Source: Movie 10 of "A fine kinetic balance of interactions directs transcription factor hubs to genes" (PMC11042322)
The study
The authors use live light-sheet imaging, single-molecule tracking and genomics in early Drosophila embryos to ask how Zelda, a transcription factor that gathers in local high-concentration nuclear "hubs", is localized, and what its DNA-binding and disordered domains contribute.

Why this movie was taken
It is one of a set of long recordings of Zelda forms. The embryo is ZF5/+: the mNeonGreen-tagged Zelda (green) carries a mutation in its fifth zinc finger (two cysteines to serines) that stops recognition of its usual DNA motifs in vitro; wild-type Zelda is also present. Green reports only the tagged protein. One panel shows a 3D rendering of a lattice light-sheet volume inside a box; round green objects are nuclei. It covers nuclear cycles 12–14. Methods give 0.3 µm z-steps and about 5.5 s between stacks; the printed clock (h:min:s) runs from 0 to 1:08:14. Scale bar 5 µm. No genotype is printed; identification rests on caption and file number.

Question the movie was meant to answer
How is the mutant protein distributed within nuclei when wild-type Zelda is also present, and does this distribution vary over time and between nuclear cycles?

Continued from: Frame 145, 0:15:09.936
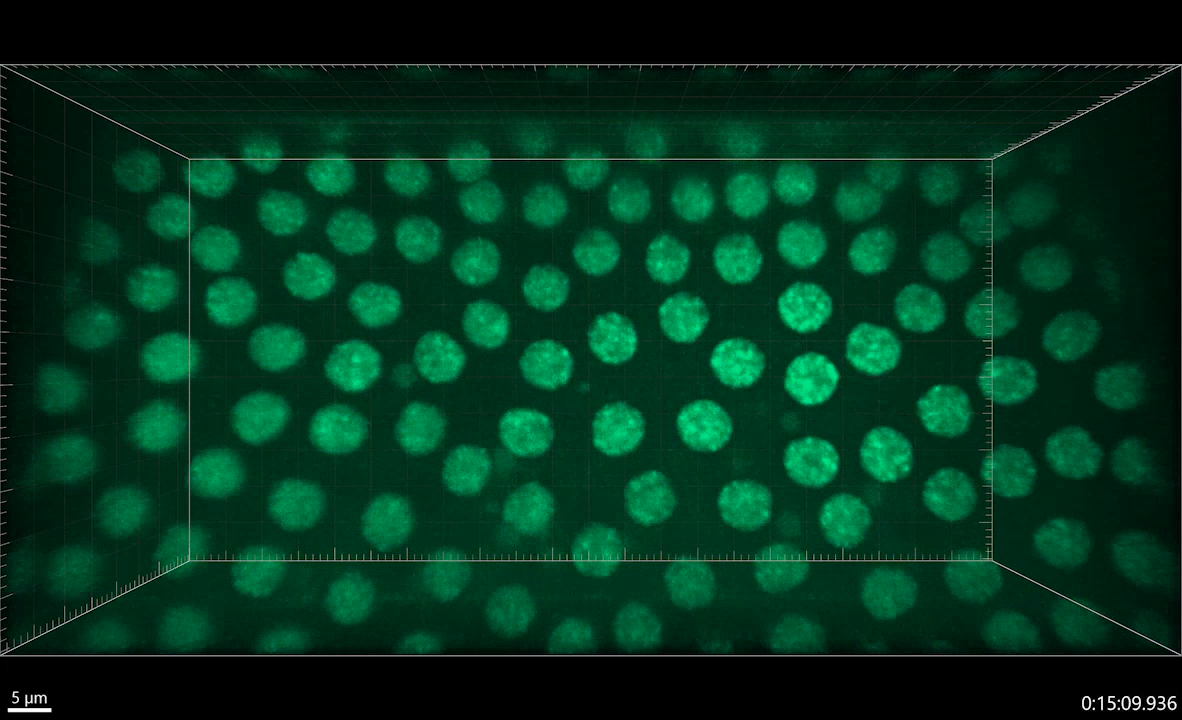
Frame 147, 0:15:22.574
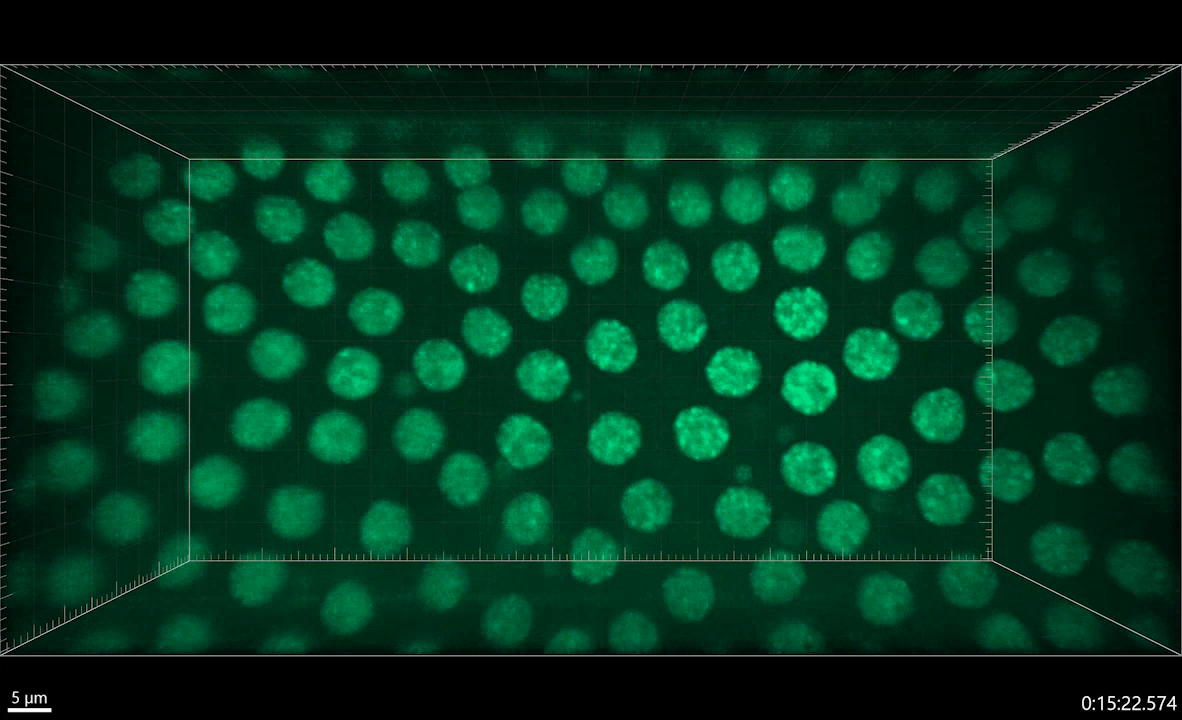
The cycle-13 nuclei continue early interphase with little net change over these 13 seconds. They stay about 6 µm across, with growth too small to measure reliably, and mutant Zelda stays about equally bright in them. Import therefore still probably offsets any dilution.

Within this steady total, the protein keeps redistributing. One nucleus loses most of the dark slot across its centre, and its neighbour now shows a distinct gap to one side, while both keep similar overall brightness. Local patches thus change over seconds without an obvious change in nuclear content. Rapid exchange at hubs or chromatin movement could do this, but so could nuclear rotation or a slightly different sampled depth. Again, no focus takes over.

A faint body about 2 µm across appears beside one nucleus where none was evident before. Such sudden appearance fits movement into view or a cytoplasmic accumulation better than a slowly filling nucleus, but it needs to persist before it means much.

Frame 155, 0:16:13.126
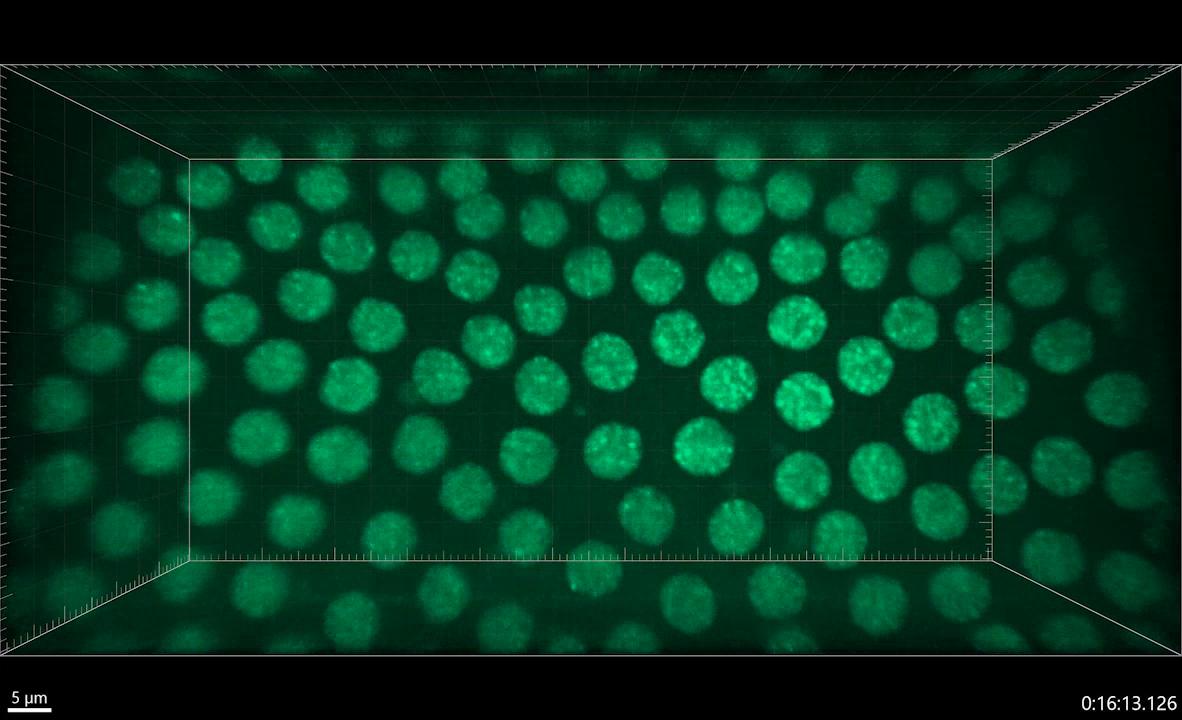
The cycle-13 nuclei are still expanding in early interphase, but more slowly: diameters rise from about 6 to 6.4 µm in 50 seconds, perhaps a fifth more volume if growth is equal in all directions, where a similar gain took half as long before. Mutant Zelda dims only very slightly inside them while the cytoplasm darkens a little. Import probably continues and almost offsets dilution.

Within the nuclei, the mutant keeps a mesh of patches and gaps, now looking finer in several central nuclei, with more small, separate spots. Expanding chromatin could divide larger patches, or smaller hubs could be forming. Much of the pattern rearranges within about 12 seconds, but part of it survives the interval, and in one nucleus a bright spot stays at the same place for most of it. Short-lived hubs may therefore recur at preferred sites, or some binding sites may hold the mutant longer.

The faint 2 µm body beside one nucleus fades over roughly 40 seconds without growing or filling. That argues against a late-filling nucleus and fits a dissolving cytoplasmic accumulation or movement out of view. A smaller body among the central nuclei persists, so these bodies may not all be alike.

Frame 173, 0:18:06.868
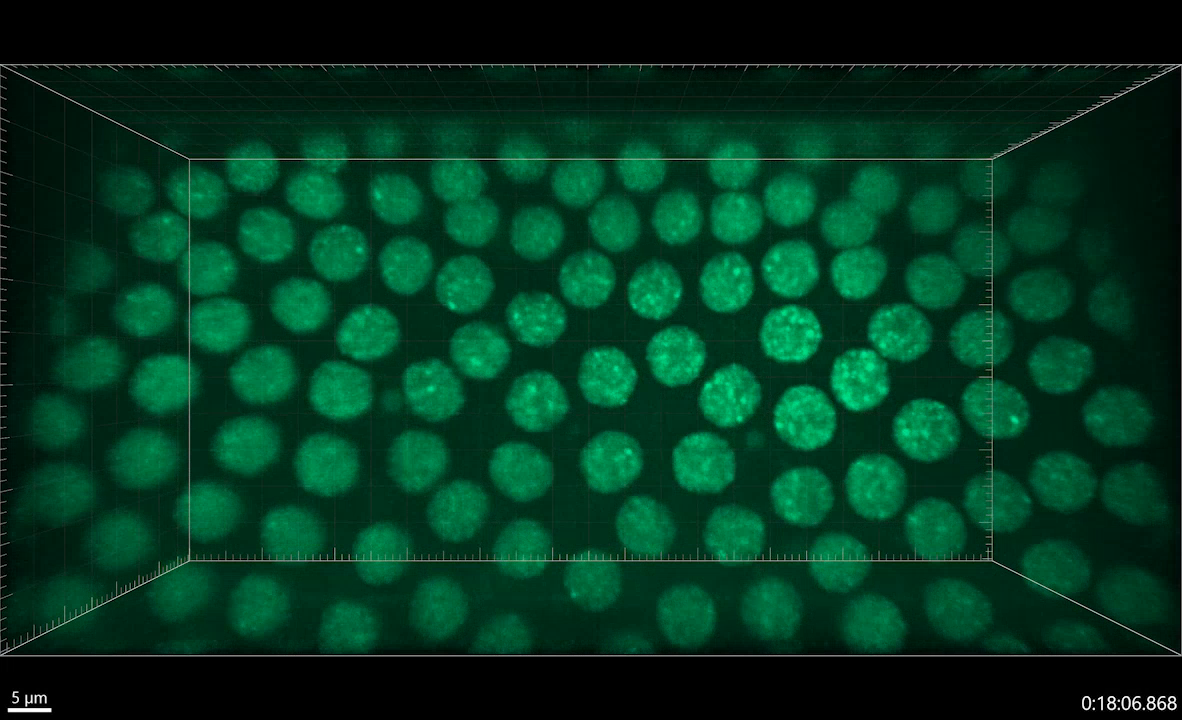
The cycle-13 nuclei are still in interphase, and their expansion is slowing: diameters rise from about 6.4 to 6.8 µm in nearly two minutes, perhaps a quarter more volume if growth is equal in all directions. Mutant Zelda dims modestly within them and no nucleus is emptying, so import probably now lags dilution, with bleaching a possible contributor.

As the nuclei grow, the mutant's mesh gives way in several central nuclei to more distinct bright spots that are spaced further apart. The number of bright spots per nucleus hardly changes, and spots and background dim about in proportion, so expanding chromatin spacing the patches apart is a simple explanation. Sites that hold or recruit the mutant, perhaps hubs shared with wild-type Zelda or compact chromatin, remain possible. Most spots are still rearranging within about 13 seconds, but in a few nuclei the brightest focus returns to the same place through much of the interval. Those sites favour repeated recruitment over purely random reshuffling.

The small body among the central nuclei persists for most of the interval, then is lost as a fainter, larger one appears beside another nucleus; movement through the sampled depth remains as plausible as assembly and dissolution.

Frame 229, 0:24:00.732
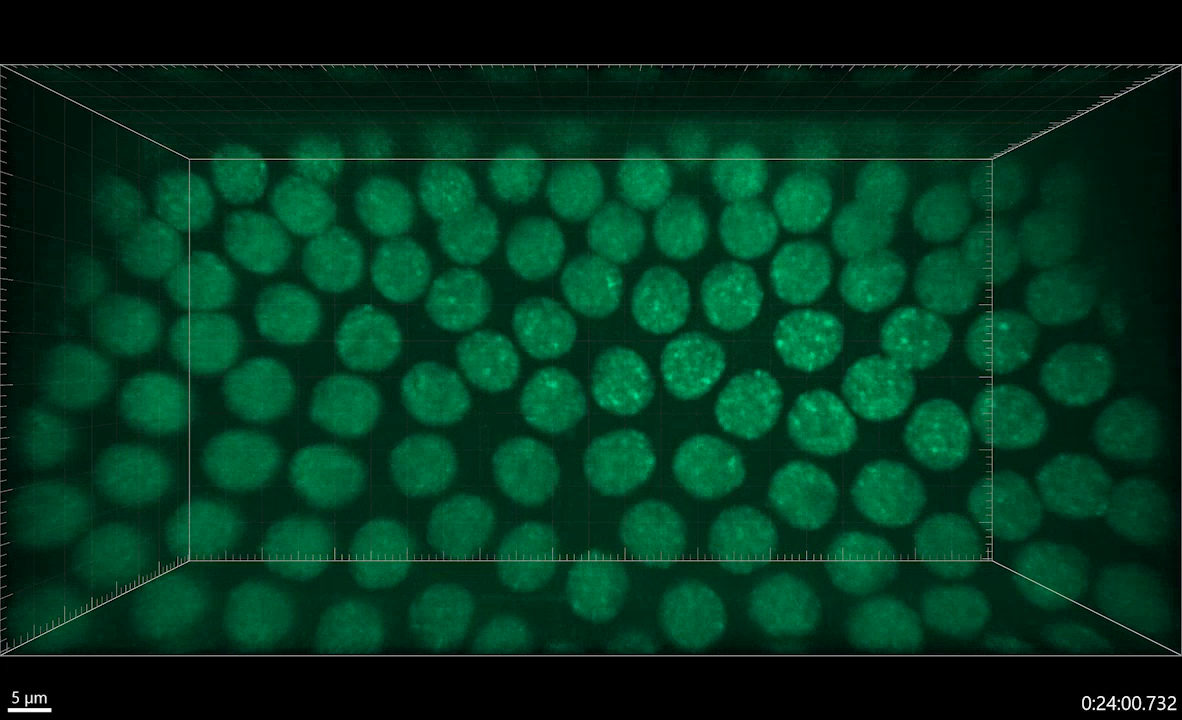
The cycle-13 nuclei are still in interphase, about 11 minutes after mutant Zelda began to refill them, and their growth is slowing further: diameters rise from about 6.7 to 7.3 µm in six minutes, perhaps a third more volume if growth is equal in all directions. Mutant Zelda dims gradually inside them while the cytoplasm stays dark, so dilution, possibly with bleaching, is a better explanation than export.

The mutant's foci fade in step with the rest of the nuclear signal: they keep about the same number and the same contrast against the nucleoplasm. Sites that recruit a steady share of the shrinking concentration would behave this way, whether hubs shared with wild-type Zelda or compact chromatin. Nuclei around the central ones have become nearly even, although weaker signal could hide their spots. The stable contrast differs from the abrupt, field-wide loss before the previous mitosis, so release has probably not begun.

Most of the spot arrangement keeps changing, but one nucleus shows a focus that flickers at a single place for nearly three minutes and is often its brightest. Not every focus is therefore short-lived, or some sites are revisited.

The two faint bodies fade within about two minutes, repeating their mid-interphase disappearance in cycle 12.

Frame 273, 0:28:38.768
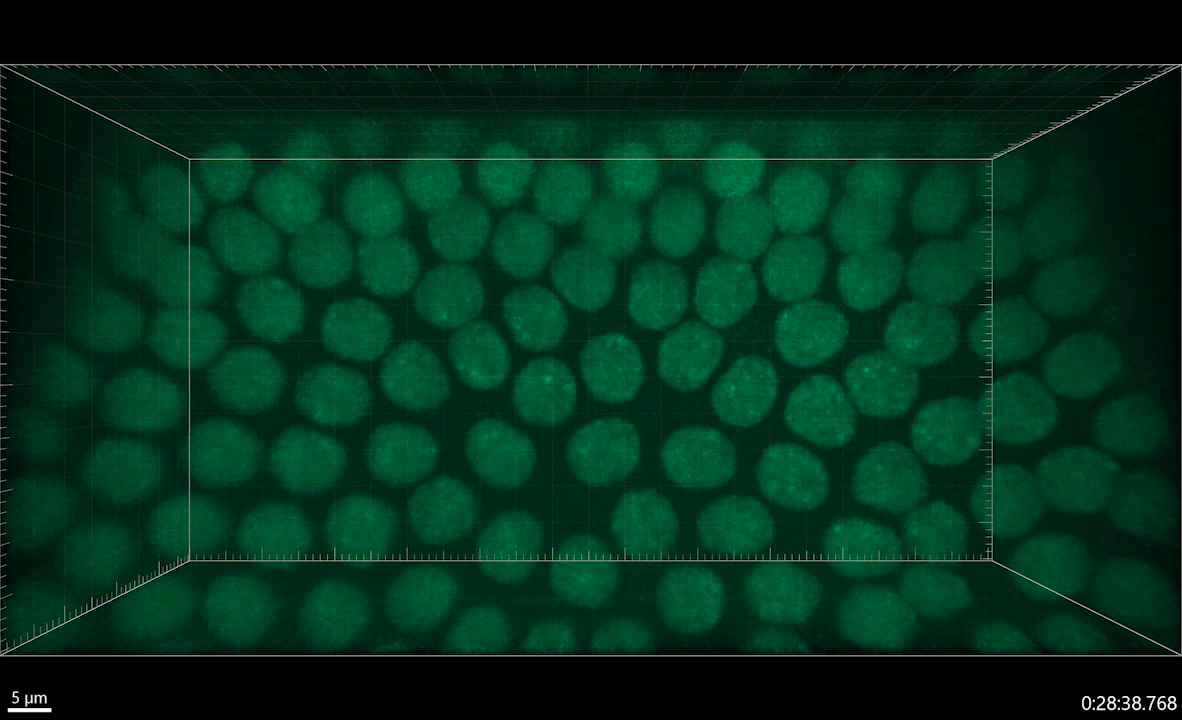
The cycle-13 nuclei are probably reaching the end of interphase, with mutant Zelda now leaving its foci for the surrounding nucleoplasm. For almost four minutes the central nuclei keep distinct spots while overall signal falls slowly. Most spots rearrange, although one rim focus keeps returning to its place for about three minutes. Within the last 50 seconds most spots fade across the field, leaving a smoother haze, though several central nuclei still hold small, clear spots. This repeats the late, coordinated smoothing of cycle 12, strengthening the case for cell-cycle-driven release from hubs or chromatin. Slow bleaching or dilution would not readily erase spots so abruptly, although a small focal shift could contribute.

The protein has not clearly escaped: nuclear edges remain distinct, and the cytoplasm has not brightened, even though nuclear signal falls by about a quarter as the spots fade. Release again appears to precede most envelope leakage. Nuclear growth has almost stopped, with diameters near 7.5 µm, so dilution explains little of the late dimming; dispersal of bright foci probably accounts for part of it. Several nuclei look slightly more oval, without the notches seen at the previous mitotic entry.

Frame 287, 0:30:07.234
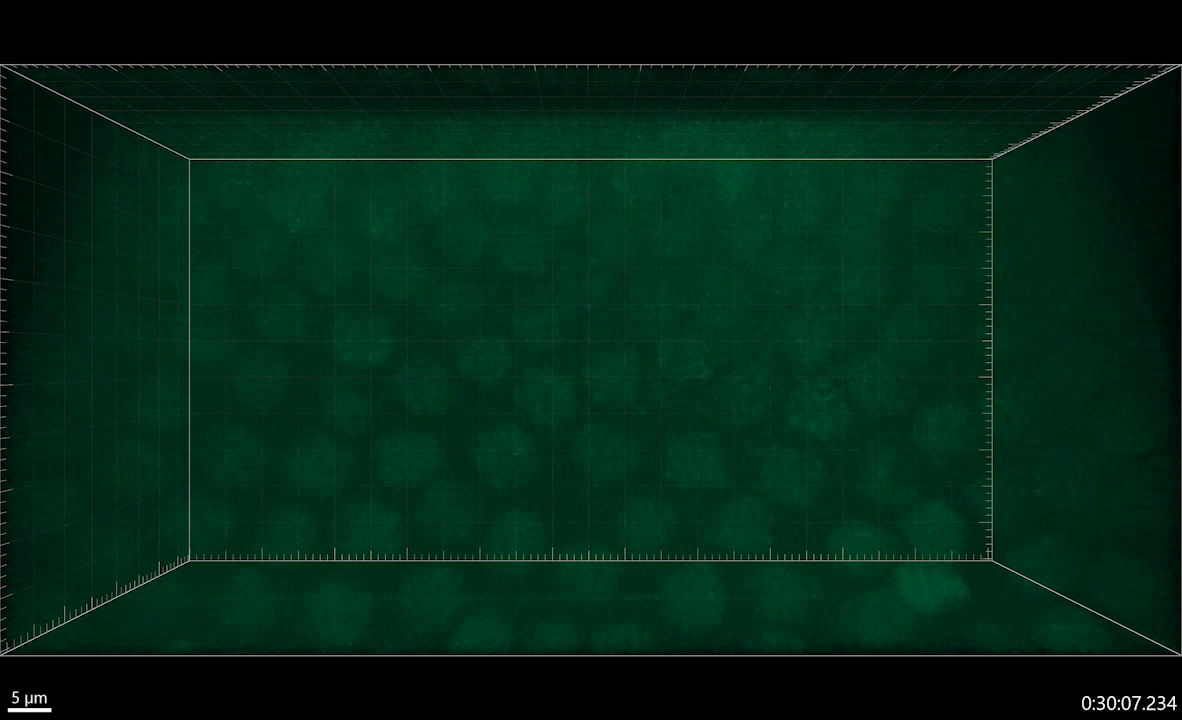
The nuclei are entering the next mitosis, presumably ending cycle 13, and mutant Zelda is spilling into the shared cytoplasm. Its remaining foci fade mainly in the first 25 seconds while nuclei stay distinct; nuclear signal above the cytoplasm then falls by about half over the next 50 seconds, with the cytoplasm brightening and outlines becoming ragged. Loss of foci again mostly precedes leakage, fitting release from hubs or chromatin before envelopes become permeable.

Most nuclei are now faint ghosts of roughly interphase size, and those on one side of the field stay visible longer, consistent with a slight mitotic wave, though uneven imaging depth could contribute. Near that edge an irregular, pointed nucleus stays clearly brighter, and a close neighbour does so more weakly. Both retain the mutant after the nuclei around them have emptied, perhaps because they are delayed. A few central nuclei retain weak grains, but no chromosome plates light up, so strong mitotic retention of the mutant remains unsupported.

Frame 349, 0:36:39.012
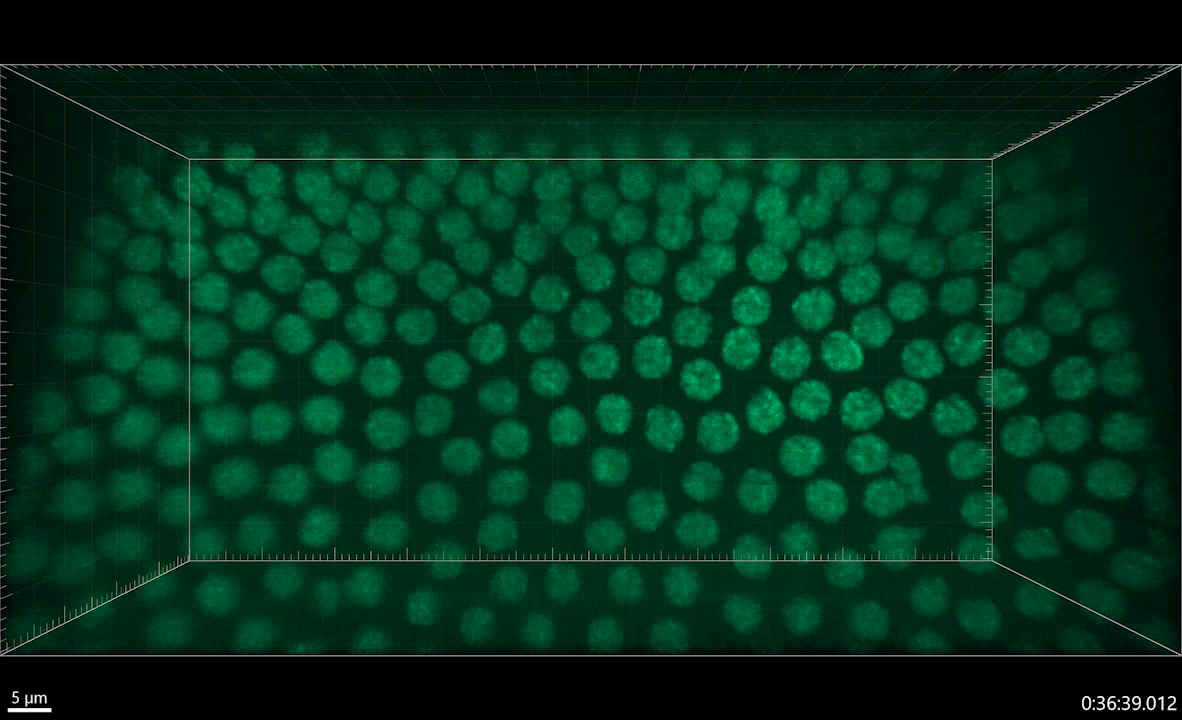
The embryo has completed another synchronous mitosis, presumably entering cycle 14: roughly twice as many nuclei now crowd the cortex, and they are rapidly reloading mutant Zelda. The protein stays evenly dispersed for about three minutes, without lit chromosome plates, again arguing against strong mitotic retention.

Daughter nuclei then refill first on one side of the field and last where the parents emptied latest. That matching order strengthens the case for a mitotic wave over uneven imaging depth. Within about a minute nearly all have filled while the cytoplasm darkens, consistent with reimport of the released pool. They widen from about 3 to 4 µm, then more slowly to 4.6 µm while staying bright, so import roughly keeps pace with dilution.

The mutant is already patchy in the smallest daughters, before they expand or round up. Uneven chromatin packing or early hub formation could explain this. Two abnormal products refill later than their neighbours, one a lobed crescent and the other a larger nucleus with a tail. They are arranged much as the two delayed parents were. They may therefore be those parents' defective progeny, though lineage cannot be followed through the dark interval.

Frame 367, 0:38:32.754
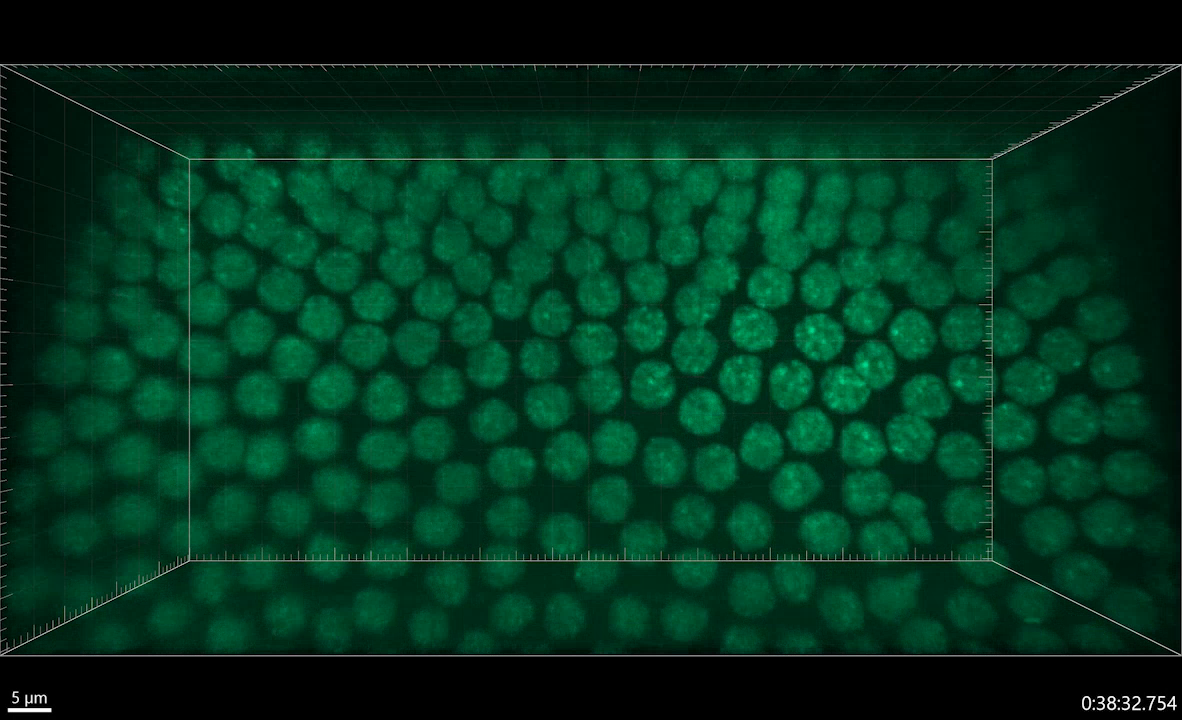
The cycle-14 nuclei are in early interphase, still swelling, while mutant Zelda shifts from patches and gaps to more distinct bright spots. Their diameters rise from about 4.6 to 5.2 µm in under two minutes, roughly 40% more volume if growth is equal in all directions. Nuclear signal falls only slightly and the cytoplasm stays dark, so import probably continues but no longer fully offsets dilution.

In the central nuclei, dark gaps and bright blotches are about equally prominent at first; within the first minute or so bright spots come to stand out, some near the rim. The patches do not clearly become finer; they become more spot-like. The same trend followed refilling in cycle 13, so it seems to be a repeatable part of early interphase; hub formation or decondensing chromatin could drive it. Part of the pattern changes within about 12 seconds, but part survives for a minute, and in some nuclei a bright focus returns to one place several times. Such recurrence fits sites that repeatedly recruit the mutant.

The lobed, crescent-like bodies near the delayed parents' former position stay lobed while their neighbours round up and expand. That strengthens the case for defective nuclei over normal, merely late daughters.

